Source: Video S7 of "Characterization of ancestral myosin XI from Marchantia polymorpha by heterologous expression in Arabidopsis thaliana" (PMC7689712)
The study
The authors put the single myosin XI of the liverwort Marchantia polymorpha, a motor protein that works on actin filaments, into Arabidopsis cells and plants to ask which functions it shares with Arabidopsis myosin XIs.

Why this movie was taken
It looks at the liverwort myosin inside a living petiole epidermal cell of a transgenic Arabidopsis plant. The plant is a quadruple knockout (xi-1 xi-2 xi-k xi-i) expressing GFP-fused full-length Marchantia myosin XI (green, the only marker). The promoter is uncertain: the file's caption says Arabidopsis XI-2, but the main text cites Movie S7 for the XI-K promoter line. Single panel, spinning-disk confocal fluorescence. The methods give 0.5 s between images; there is no printed clock, and 61 frames would span about 30 s if each is one time point. A white scale bar is at lower right; its length is not stated for the movie.

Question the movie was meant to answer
Where is the GFP-tagged myosin in the cell, what form does the signal take, and does it change position over time, and if so how?

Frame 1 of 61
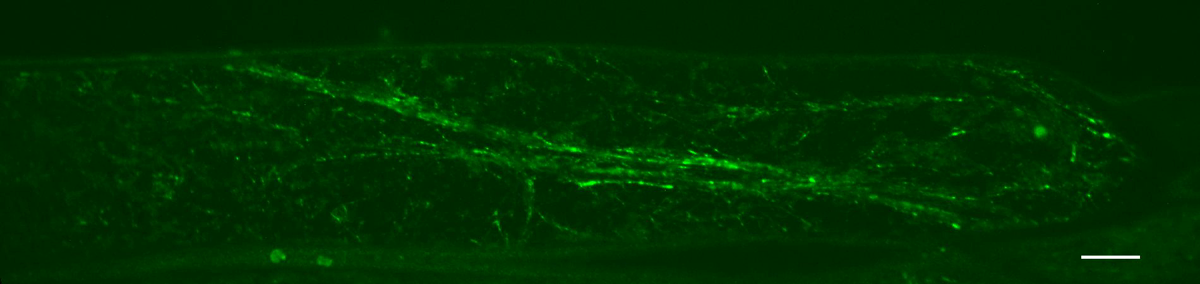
This is a long petiole epidermal cell, in which a large central vacuole normally confines the cytoplasm to a thin cortical layer and strands. Actin bundles run through that cytoplasm. In plants generally, myosin XI dimers bind cargo or membrane adaptors through their tails and step along actin using ATP; organelles and vesicles move with them, and the dragged cytoplasm streams. This plant lacks four of its own myosin XIs, a loss known from other work to slow streaming and organelle movement severely. The GFP-tagged liverwort motor therefore works with little competition from them, and the movie asks whether it finds Arabidopsis tracks and travels on them.

At the start, the motor is unevenly distributed: it is concentrated in spots and short streaks lined up along several near-parallel cables running lengthwise through the cell, with finer branches and scattered spots in the cytoplasm between. Such beaded files suggest myosin bound to actin bundles, probably clustered on vesicles or other membranes, although neither actin nor cargo is labelled. A weaker haze around the cables could be unbound motor or out-of-focus signal. The streaks may be clusters strung along a filament, or spots smeared by movement during exposure; one frame cannot show whether anything is moving.

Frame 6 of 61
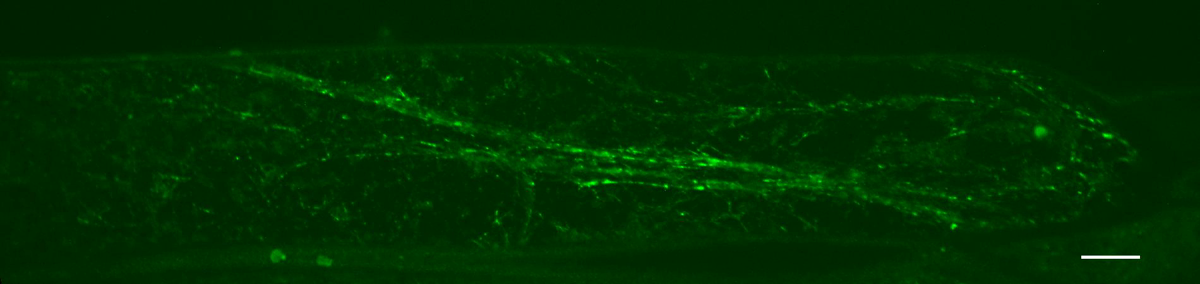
The liverwort motor is now seen travelling, and in both directions. At the front of one beaded file along the lower main cable, a bright cluster advances steadily toward the tapered cell end in every frame, covering about half a scale-bar length in roughly 2.5 s (if each frame is one time point). A smaller cluster follows on the same path, slightly slower, so the gap between them widens. Just above the leader, another spot travels the opposite way, away from the tapered end, by about 0.3 scale-bar lengths. Motion along lines in opposite directions, while other spots stay put, favours active stepping on actin over diffusion or cell drift, and differing speeds argue against one rigid filament sliding. Neighbouring tracks probably have opposite polarity, although opposed local streams could carry the clusters too.

The cable network keeps its overall layout, while bright streaks within the upper strands rearrange too densely to track individually. Some spots between cables barely move, so the motor is probably in both mobile and tethered or unengaged states. The tracked clusters may be myosin gathered on membrane cargo, which remains unlabelled.

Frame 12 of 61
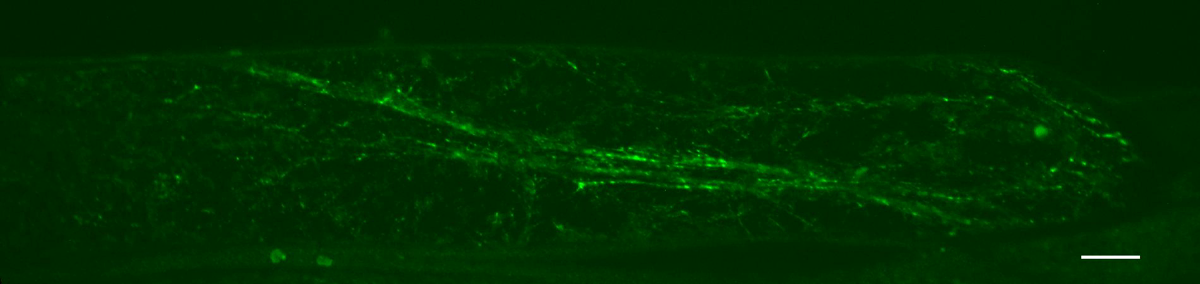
The liverwort motor keeps running along the central cables, but its traffic is stop-and-go and two-way. In the upper strand of the main bundle, a bright streak moves toward the tapered end, covering roughly 0.4 scale-bar lengths by frame 12, and beads on the thin lower strand shift the same way. The counter-moving spot beside the lower strand pauses over frames 7 to 10, then resumes its run away from the tapered end. Round bodies elsewhere stay put, so cell drift cannot explain this. Tobacco myosin XI walks only toward actin's plus (barbed) end [PMC3437519]; if the liverwort motor does the same, these neighbouring tracks have opposite polarity.

Not all motor is mobile. At the rear end of the lower strand, a patch tightens into a bright, small-branched focus that stays fixed, while the stretch just ahead loses signal. It may mark a filament junction or a tethered membrane where motor is held. The leading cluster tracked earlier halts by about frame 8, then spreads and dims slightly in place, so it has probably met an obstacle or become tethered.

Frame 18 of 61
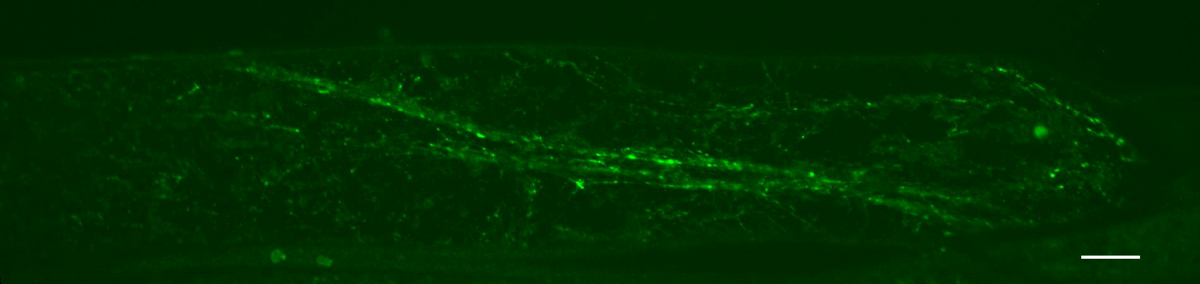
The liverwort motor now runs in opposite directions on side-by-side strands. In the upper central strand, the bright streak draws out into a nearly continuous line, then resolves by frame 18 into two clusters, both advancing toward the tapered end; the leader gains roughly 0.4 scale-bar lengths in about 3 s. Just below it, the counter-moving cluster shifts into the middle strand and covers about 0.6 scale-bar lengths away from the tapered end in the same time. The two streams pass close by each other, which suggests adjacent actin bundles of opposite polarity. The bright upper line could be many motors spread along one bundle, or a motor-coated membrane being stretched and divided; without a membrane marker these cannot be separated.

On the thin lower strand, a trailing cluster advances about 0.4 scale-bar lengths and reaches a bright patch that hardly moves, so the two become hard to tell apart. Neighbouring motor on one track thus runs and pauses independently, probably through tethering, crowding or changing attachment to actin. The branched focus behind this strand remains bright and fixed, supporting an anchoring site.

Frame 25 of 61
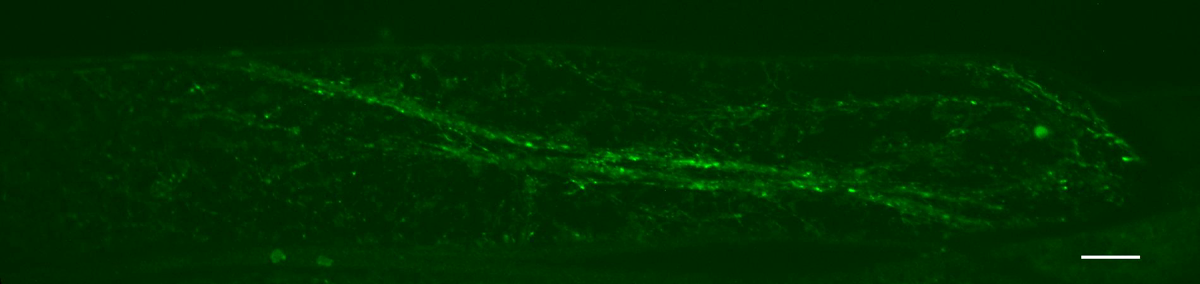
The liverwort motor's clusters now catch up with one another in one strand while others run the opposite way nearby. In the upper central strand, the trailing of the two clusters seen at frame 18 outpaces the leader, about 0.4 versus 0.3 scale-bar lengths over three frame steps. By frame 23 the two can no longer be told apart within one elongated streak, which is breaking into beads by frame 25. They may fuse physically, or simply pass on neighbouring filaments of a bundle too fine to resolve.

In the middle strand, the counter-moving cluster goes a further 0.4 scale-bar lengths away from the tapered end, slowing as it goes. Nearer the tapered end, on the continuation of the lower bundle, a compact spot brightens and runs the same way for about one scale-bar length, nearly 0.3 per second. A small bead on the thin lower strand, ahead of the branched focus, moves toward the tapered end. Direction thus goes with the strand, as expected if each actin bundle has its own polarity. The focus stays in place but loses about a third of its signal, so motor is probably being released, although a move out of focus could look the same.

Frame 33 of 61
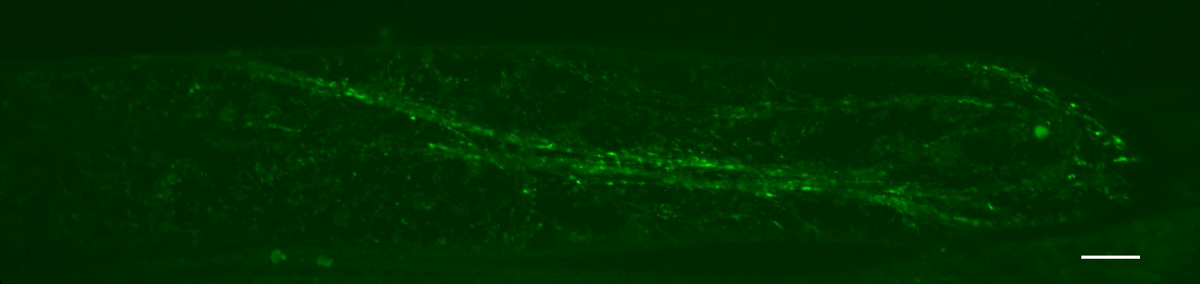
The liverwort motor now makes long runs in both directions at once. A compact cluster enters along the upper edge of the central bundle and advances toward the tapered end in every frame, covering about 0.8 scale-bar lengths in 4 s. It is fastest around frames 25 to 29, then slows among many small beads, perhaps from crowding or fewer engaged motors. Over the same 4 s, the bright compact spot on the lower bundle nearer the tapered end covers a similar distance the opposite way, also slowing as it goes. In the middle strand between, the counter-moving cluster comes to rest and fades. Opposed runs and stops so close together make a single uniform stream an unlikely carrier.

On the thin lower strand, a bead pauses until about frame 28, then creeps toward the tapered end by about 0.3 scale bars, while the beaded file ahead lengthens. The motor is probably spreading along an existing actin filament, though filament growth or movement into focus remains possible. A bright patch farther along softens into haze, consistent with dispersal or defocus. One bead within the branched focus brightens again from about frame 30, while the site as a whole stays about half as bright as at frame 18.

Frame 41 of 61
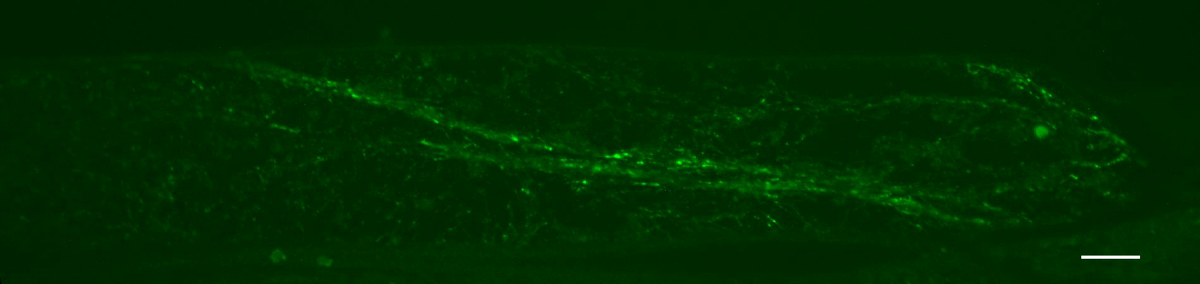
The liverwort motor now shows queueing: clusters stall and those behind catch up. On the thin lower strand, a bead advances about a third of a scale bar toward the tapered end in frames 33 to 38, while the bead ahead barely moves, so their gap roughly halves. The pair then becomes a short beaded file that stretches forward by frame 41. On the upper edge of the main bundle, a cluster creeps forward until frame 37, then stops, and a brighter streak from behind closes on it by frame 41.

Traffic in the other direction continues. The spot on the lower bundle nearer the tapered end covers about 0.65 scale-bar lengths away from that end, slower than before, and nears a brighter stretch of the bundle. In the arc at the tapered end, a bright cluster moves back from the tip along the cell edge by about half a scale-bar length, so motor leaves the tip as well as heading toward it.

Each cluster seems to pause and restart on its own, probably as its motors detach, meet an obstacle or are briefly tethered. Crossing filaments or membrane contacts could supply such obstacles, but neither is labelled.

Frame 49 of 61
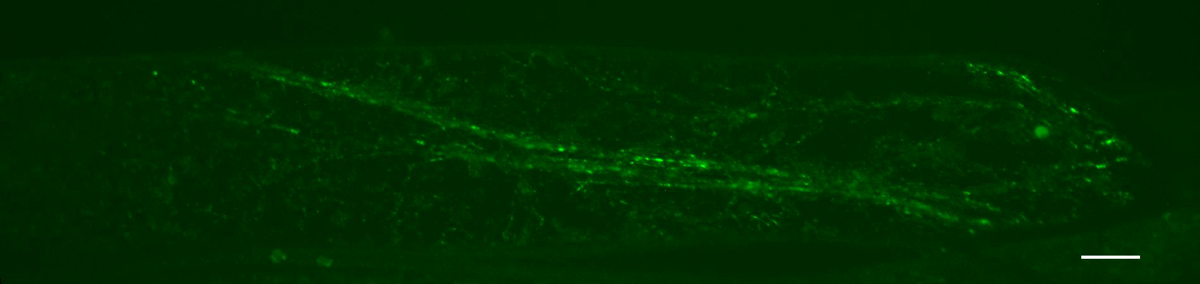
The liverwort motor restarts after its queue and makes another long run. On the upper edge of the main bundle, the bright streak holds still over frames 41 to 42, then advances at a nearly steady rate, covering about 0.7 scale-bar lengths toward the tapered end by frame 49. On the way, a trailing cluster separates from it by frame 46 and follows. The long pause-free phase after the stall suggests that the block was temporary, such as a tether or crossing filament giving way, rather than the end of the track.

Opposite runs continue beside it. A spot in the middle strand covers about half a scale bar away from the tapered end in frames 44 to 49, and another on the lower bundle nearer that end covers nearly a whole scale bar the same way in 4 s, while the earlier long-distance spot has halted at a bright stretch ahead.

On the thin lower strand, a bead pair advances about half a scale bar toward the tapered end, then slows. The branched focus brightens around frames 41 to 43, then its brightest bead dims while a thin line of signal extends forward. This suggests, without proving, that the site releases motor onto the strand.

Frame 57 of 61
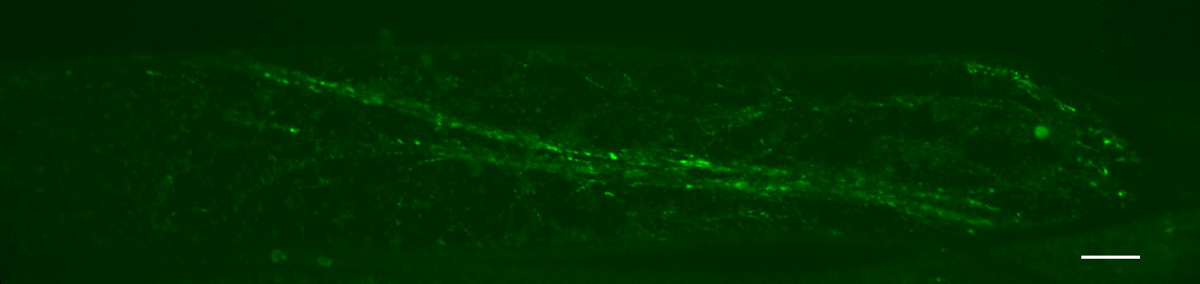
The liverwort motor repeats its run-and-catch-up behaviour, now in compact clusters. On the upper edge of the main bundle, the leading cluster speeds about half a scale-bar length toward the tapered end by frame 53. It then merges in appearance with a patch that had barely moved, and slows. Its follower keeps coming and closes much of the gap by frame 57. Slowing at an occupied stretch fits crowding or a shared obstacle on the track, although a dense bundle could merely superimpose separate clusters.

Farther back, a new arrival covers about half a scale bar between frames 52 and 57 and tightens into a compact spot. On the thin lower strand, a bead pair draws into one spot that hardly moves after frame 56. Motor-bearing membranes may be fusing or bunching.

The opposite stream behaves alike: a middle-strand spot runs nearly half a scale bar away from the tapered end by frame 53, then almost stops, while a compact spot near that end covers a similar distance over the whole interval. Just below the bundle, a pair of beads stays put from frame 52, probably tethered or unengaged. Bulk flow sweeping everything along would not give this mixture.

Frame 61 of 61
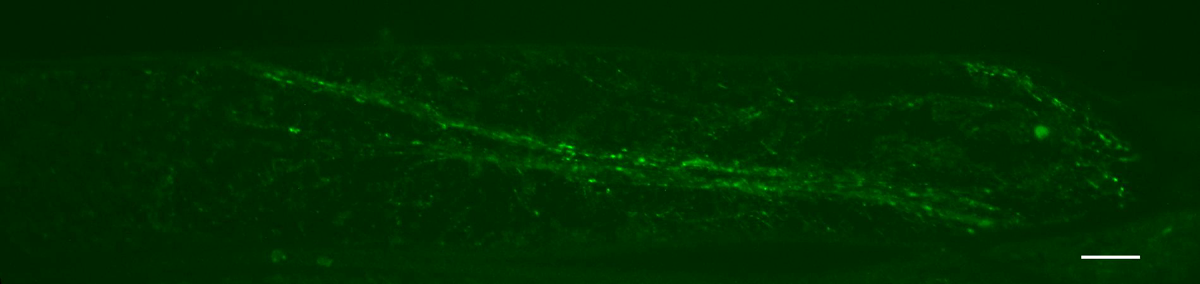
The liverwort motor is still running both ways as the movie ends, and one of its clusters splits into a mobile and a stalled part. The spot that had tightened on the upper strand advances about half a scale bar toward the tapered end in roughly 2 s. From frame 58 it leaves a smaller spot behind that barely moves, while a follower covers about 0.4 scale bars and nearly reaches that spot. The earlier compact spot was therefore probably bunched or overlapping motor clusters rather than fully fused membrane, although a membrane pulled apart by its motors could look similar. Just below, a middle-strand cluster moves about 0.3 scale bars away from the tapered end.

The arched patch farther ahead stays put as its beads blend together. The off-bundle pair reshapes and dims in place, so it is tethered but not unchanging.

Across the movie, the motor lines up along probable actin bundles and moves in independent runs and pauses, each strand keeping its own direction and neighbours often opposed. This suggests that it works on Arabidopsis tracks of both polarities. Whether it restores cargo transport or streaming is not shown.

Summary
Myosin XI binds cargo membranes or adaptors by its tail and, in plants generally, steps along actin using ATP. In this cell, which lacks four of its own myosin XIs, the GFP-tagged liverwort motor gathers in spots and beaded files along lengthwise cables, probably actin bundles (0 s, frame 1; times assume 0.5 s per frame). From the first seconds it travels both ways: clusters in the upper and thin lower central strands run toward the tapered cell end, while those in the middle strand between them, and on the lower bundle nearer that end, run away from it. Runs toward the tapered end at about 12-16 s and 20-24 s covered 0.7-0.8 scale-bar lengths each, near 0.2 per second. The longest trackable run went the other way, about 2.5 scale-bar lengths over 9-21 s, slowing from nearly 0.3 per second to a halt. Clusters also stalled, and followers caught up (about 16-20 s and 24-28 s). Apparent joining was sometimes undone: a compact spot split into mobile and stalled parts at about 28-30 s. The main bundle persisted. Opposed, independent runs beside stationary spots favour active stepping over drift or one uniform stream, although local flow may contribute. The whole cell dimmed by about 40%, probably by bleaching, so slow fading alone is weak evidence of motor loss.

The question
The motor lies in the cytoplasm, concentrated along several lengthwise strands and an arc near the tapered end, with scattered spots and weaker haze between (frames 1, 12, 33, 49, 61). It takes the form of spots, short streaks and beaded files. It does change position: clusters move along the strands in both directions, each strand keeping mainly one direction, with pauses, merging and splitting (frames 1-6, 12-18, 25-33, 41-49, 57-61), while some spots stay put. In the arc, motor moves back from the tip along the cell edge (frames 33-41), and the finer side strand opposite the arc's inner side carries it toward the tip. The movie answers location, form and movement clearly. It answers mechanism only partly, because actin and cargo are unlabelled, and absolute speed not at all, because the scale bar has no stated length.

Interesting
1. Neighbouring strands carry motor in opposite directions throughout. I am confident of the directions, less of the cause. Tobacco myosin XI moves only toward actin's plus end [PMC3437519], and in Arabidopsis root hairs looping bundles are thought to provide tracks running both ways [PMC3953408]; bundles of opposite polarity would explain this cell too. Kymographs with labelled actin, a reversible actin-depolymerising drug and a motor-dead mutant would separate stepping from opposed streams; an independent polarity assay would test the tracks.

2. Clusters stall and followers catch up (frames 33-41, 49-57). Crossing filaments, membrane contacts or crowding could block the motor. The pauses are well supported, their cause is not. Labelling actin and ER alongside the motor, with faster imaging, would test whether stalls fall at crossings or contacts.

3. A branched focus on the lower strand stays in place while its signal changes: bright to about frame 22, about half by frame 27, partly recovered around frames 38-46. A line of signal extends from it around frames 41-49. It may be a filament junction or a membrane that holds and releases motor. I am moderately sure of the site, unsure of release, since focus changes could mimic it. Photoactivating motor there, in z-stacks, would show whether it leaves along the strand.

